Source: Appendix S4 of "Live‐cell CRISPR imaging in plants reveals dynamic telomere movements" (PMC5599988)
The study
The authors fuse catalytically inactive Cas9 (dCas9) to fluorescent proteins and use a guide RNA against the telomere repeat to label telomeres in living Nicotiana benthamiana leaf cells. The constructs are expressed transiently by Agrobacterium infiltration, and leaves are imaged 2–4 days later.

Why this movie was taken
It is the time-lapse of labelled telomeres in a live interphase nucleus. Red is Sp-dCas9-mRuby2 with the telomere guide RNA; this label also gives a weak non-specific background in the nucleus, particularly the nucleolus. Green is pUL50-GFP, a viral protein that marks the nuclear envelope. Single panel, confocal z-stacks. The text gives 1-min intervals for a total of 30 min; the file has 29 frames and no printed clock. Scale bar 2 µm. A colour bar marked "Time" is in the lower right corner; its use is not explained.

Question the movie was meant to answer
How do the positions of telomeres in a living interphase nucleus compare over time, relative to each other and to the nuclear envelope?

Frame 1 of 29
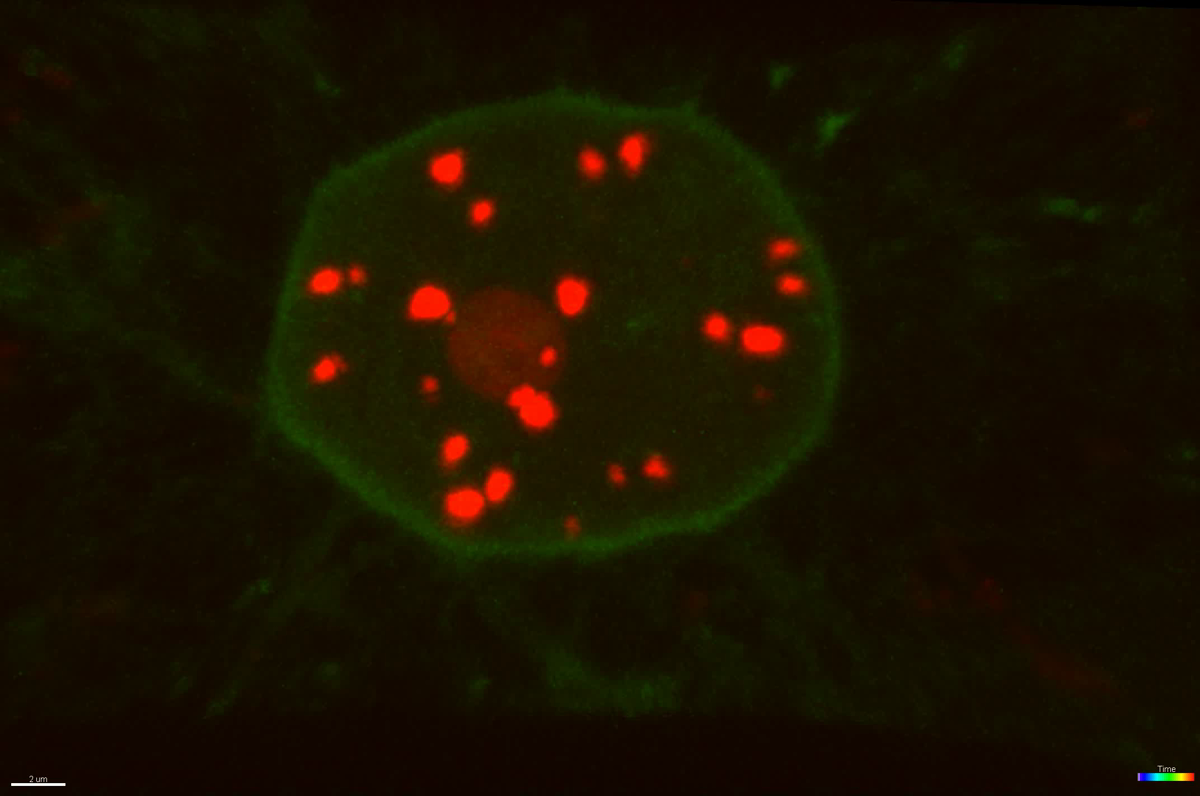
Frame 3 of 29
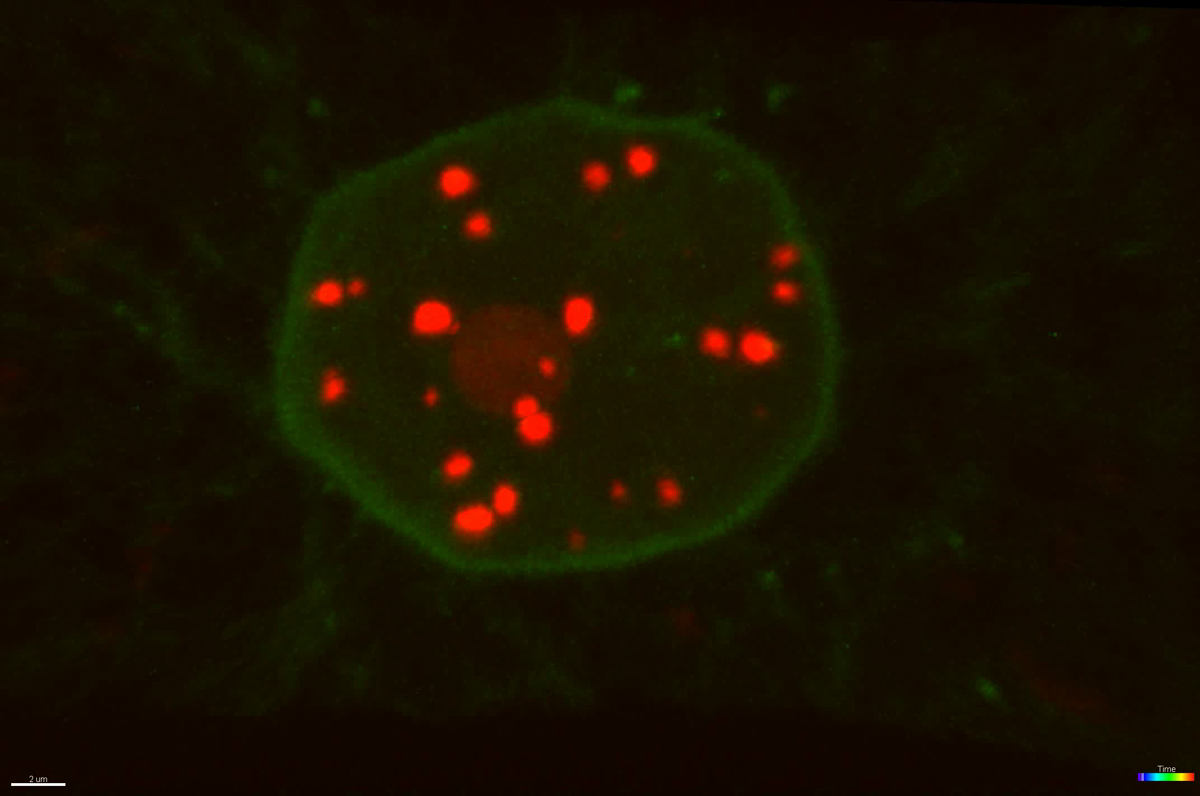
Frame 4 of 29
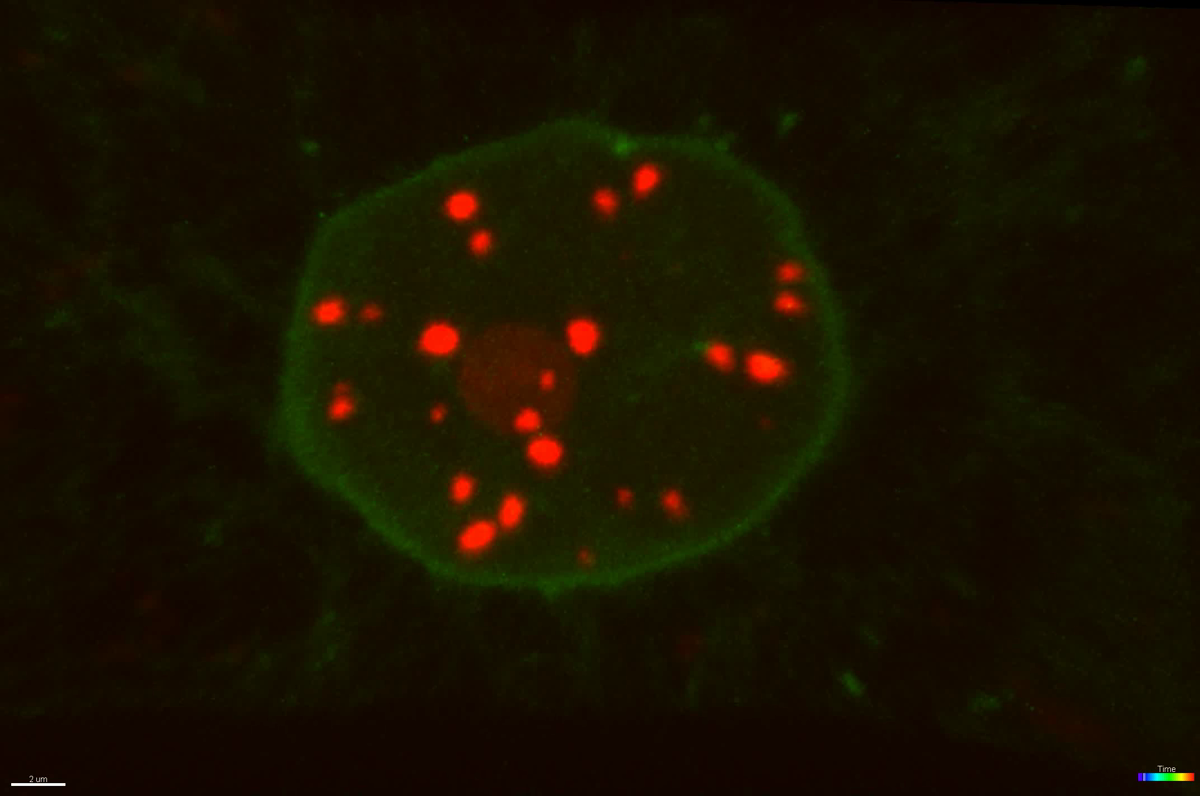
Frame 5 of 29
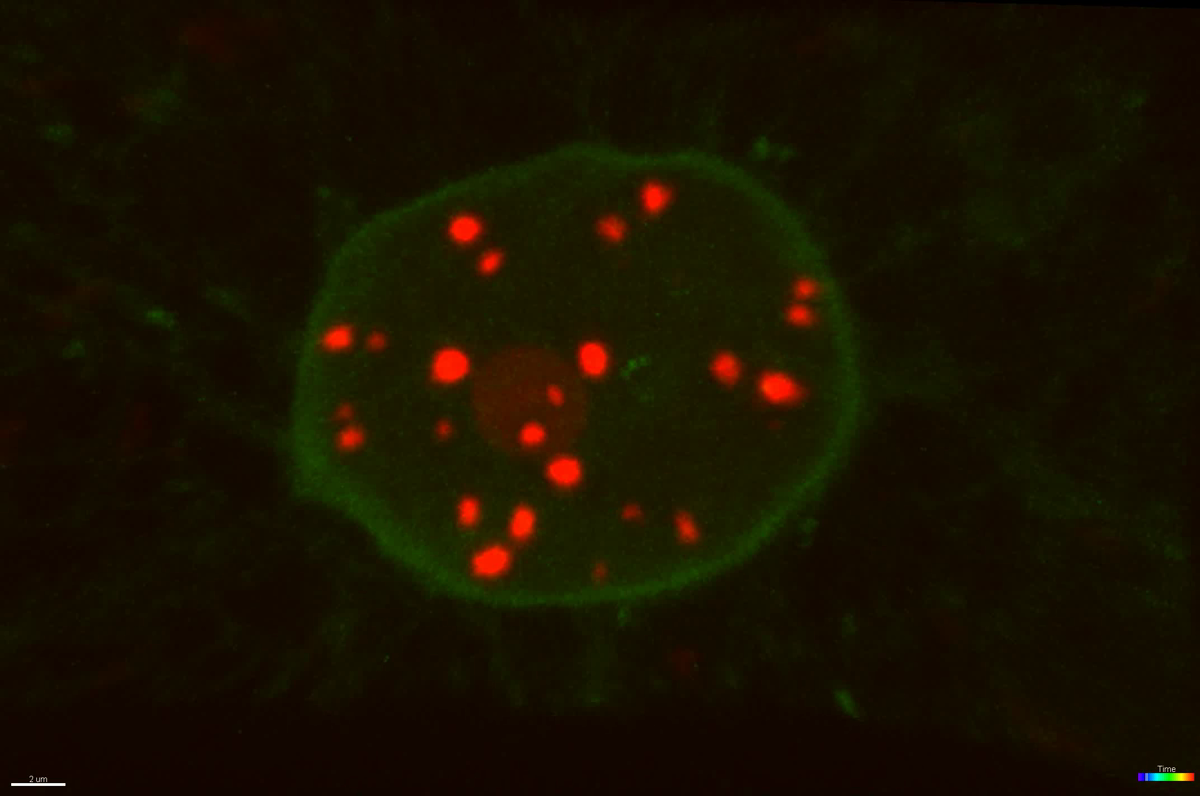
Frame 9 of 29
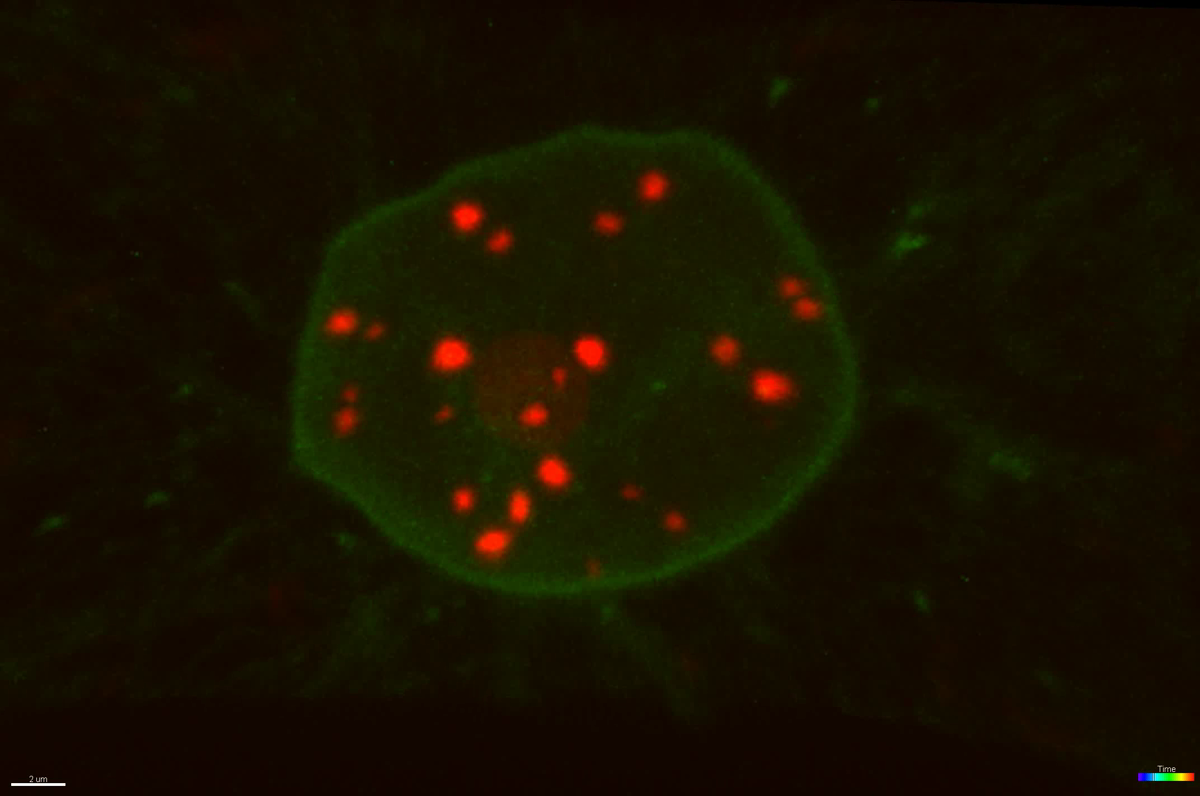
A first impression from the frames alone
Separated telomere pairs share one two-component waveform, and its two components reverse at different times. Seen, by approximate eye measurement: along the short axis, the separation vectors of the nucleolar pair, the end pair and both long-side pairs change in a common sense until about frame 10, then reverse by frame 16. Along the long axis, the nucleolar pair, end pair and satellite drift slightly one way until about frames 14-17, then strongly the other way. The satellite moves from one side of its large partner to the other and back. The fit is imperfect for one long-side pair early on. Inference: a shared signal in distant pairs is hard to get from independent chromatin wandering. It fits rocking about an axis that changes direction, first mainly about the long axis and later about the short axis. Relative depth could then be recovered from the projection alone, leaving a residual as the true local motion.

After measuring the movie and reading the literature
Tilting and drift mimic coordinated telomere movement
In one living leaf nucleus, all eight telomere pairs measured shift in step mostly because the whole set of telomeres tilts by roughly ten degrees and is filmed in perspective while drifting, so no coordination between telomeres is needed to explain it.

The limits come first. This is one nucleus; no other movie opened shows a second one that could test it. Raw z-stacks are not available, so depth comes from the size of the authors' rendered spheres. I did not measure whether the envelope itself tilts. The set of foci is seen to tilt; that the whole nucleus does so is inferred.

What is seen: in 8 of 8 pairs the short-axis separation reaches an extreme around frames 5-10 and then reverses. In the long axis all 8 end with a late swing, but only 5 of 8 clearly turn at about frames 13-17; one is flat and two turn earlier, and one long-side pair agrees poorly. The shared two-component waveform is real, less uniform along the long axis than claimed.

It is a depth signal. S6 tracks the same nucleus, and S5 shows that the rendering is in perspective, because one sphere swells and shrinks in a static scene. For 16 of 23 foci, depth from 2D tracks alone agrees with sphere-size depth at r=0.97, and shuffled controls do not reach this. The proposed factorisation works.

The early part is tilt about the long axis, 7-10 degrees by method, back near zero by frame 14. Height changes match sideways shifts (r=0.98), though with slope 0.66 rather than 1. Later tilt is about the short axis, 5-9 degrees. So a changing axis is supported.

Two corrections follow. Drift in a perspective view supplies about a quarter to a third of the depth slope, and late in the movie opposes it in y. Also, a rigid body is not enough: it leaves 35-39% of variance against 14% for unconstrained rank 3, and at frames 15 and 20 it predicts held-out foci worse than simple shift.

Letting the set stretch and shear lowers held-out error at frame 29 from 0.92 to 0.38 um2, with the same direction in 9 of 9 calibration settings. It does not help at frame 5 and hardly at frame 10. The outline narrows from 8.79 to 8.05 um, less than the foci do. Shared deformation is likely but not shown; optics or depth error could contribute.

The paper already reports nuclear movement in three dimensions and removes translation and rotation before computing MSD. PMC535927 already uses affine correction for nuclear motion. The rocking is therefore an ordinary nuisance. What remains new is a measured split for one nucleus, and an open question about deformation left in its MSD.

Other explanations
1) Parallax only. For: perspective view; x slope follows predicted parallax, r=0.97. Against: too small; y correlation 0.42, and by frame 29 y parallax has the opposite sign (+0.8 against -2.0 px/um); leaves 78% of variance and 99% in held-out foci. Alone 3%; contributes about 95%.
2) Independent telomere wandering. Against: 79% vs surrogate maximum 48.5%; depth r=0.97. Under 1%. This test does not separate tilt from depth-graded chromatin motion.
3) The telomere set or chromatin turns inside a steady envelope. For: outline centre shifts relative to foci. Against: no direct test. 10%.
4) In-plane shift and turn. Leaves 72-74%. Under 1% alone.
5) Stack-scan skew (motion during the z-scan). Correlation with velocity only 0.37 (x), 0.21 (y); does not explain the matching dz/dY. Alone under 2%; minor part 10%.
6) Rigid rotation with a wrong depth scale. Of six depth scales, 1.0-1.2 is best and still leaves 35%; a second scan favoured 1.3-1.6 slightly. Main cause of excess residual 15%.
7) Shared shear/flattening. For: affine beats rigid at the last frame in 9 of 9 calibration settings (0.36-0.44 vs 0.84-1.09 um2). Against: of six frames listed, affine is clearly better at four (15, 20, 25, 29), close at 10 (0.23 vs 0.27) and not better at 5 (0.26 vs 0.25); 2D affine was worse than 2D shift-and-turn for held-out foci (0.82 vs 0.72); y contraction is 13% in foci but 8% in the outline, and the 22% z stretch may be optical. 60%.

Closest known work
PMC5599988 (source; opened, passages, Figs 2 and 4): same data; states 3D nuclear movement and removes rigid rotation. Lacks the tilt time course, parallax and deformation residual.
PMC535927 (opened, keyword passages): nearest outside paper. States that translocation, rotation and shape change overlay nuclear particle motion, and corrects with rigid and affine registration. Differs: other particles, chromatin stain registration in nuclei of cultured cells, not plant telomeres.
PMC5100022 (opened, keyword passages and live-imaging section): telomere MSD in Arabidopsis ku70 roots; no rotation described in what I read.
PMC6811650 (opened by keyword): no match.
Left as new: only the measured tilt/parallax/deformation split for this one nucleus. No structure-from-motion paper on telomeres appeared in one targeted search; the searches were few and match titles and abstracts only.

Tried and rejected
Uncorrected circular sphere radii suggested that the late x-z motion was mostly shear (dx/dZ -23%, dz/dX +5%). Off-axis perspective lengthens sphere images; after correction dz/dX is 9% (5-14% across settings) and the split is rotation 0.170+/-0.020, shear 0.079+/-0.022 rad, so 'shear, not rotation' was dropped. Parallax alone, my first suspicion, is too small. An orthographic fit left 87% but used a structure built under perspective, so it gets no weight. LoG detection split saturated foci and was replaced by S6 colour tracks. 7 of 23 foci with gaps, mostly from occlusion, were left out of the 3D fits. One S5 script failed, rerun in a check. With the call budget spent, the envelope-tilt test and a per-focus count of affine improvement were not run.

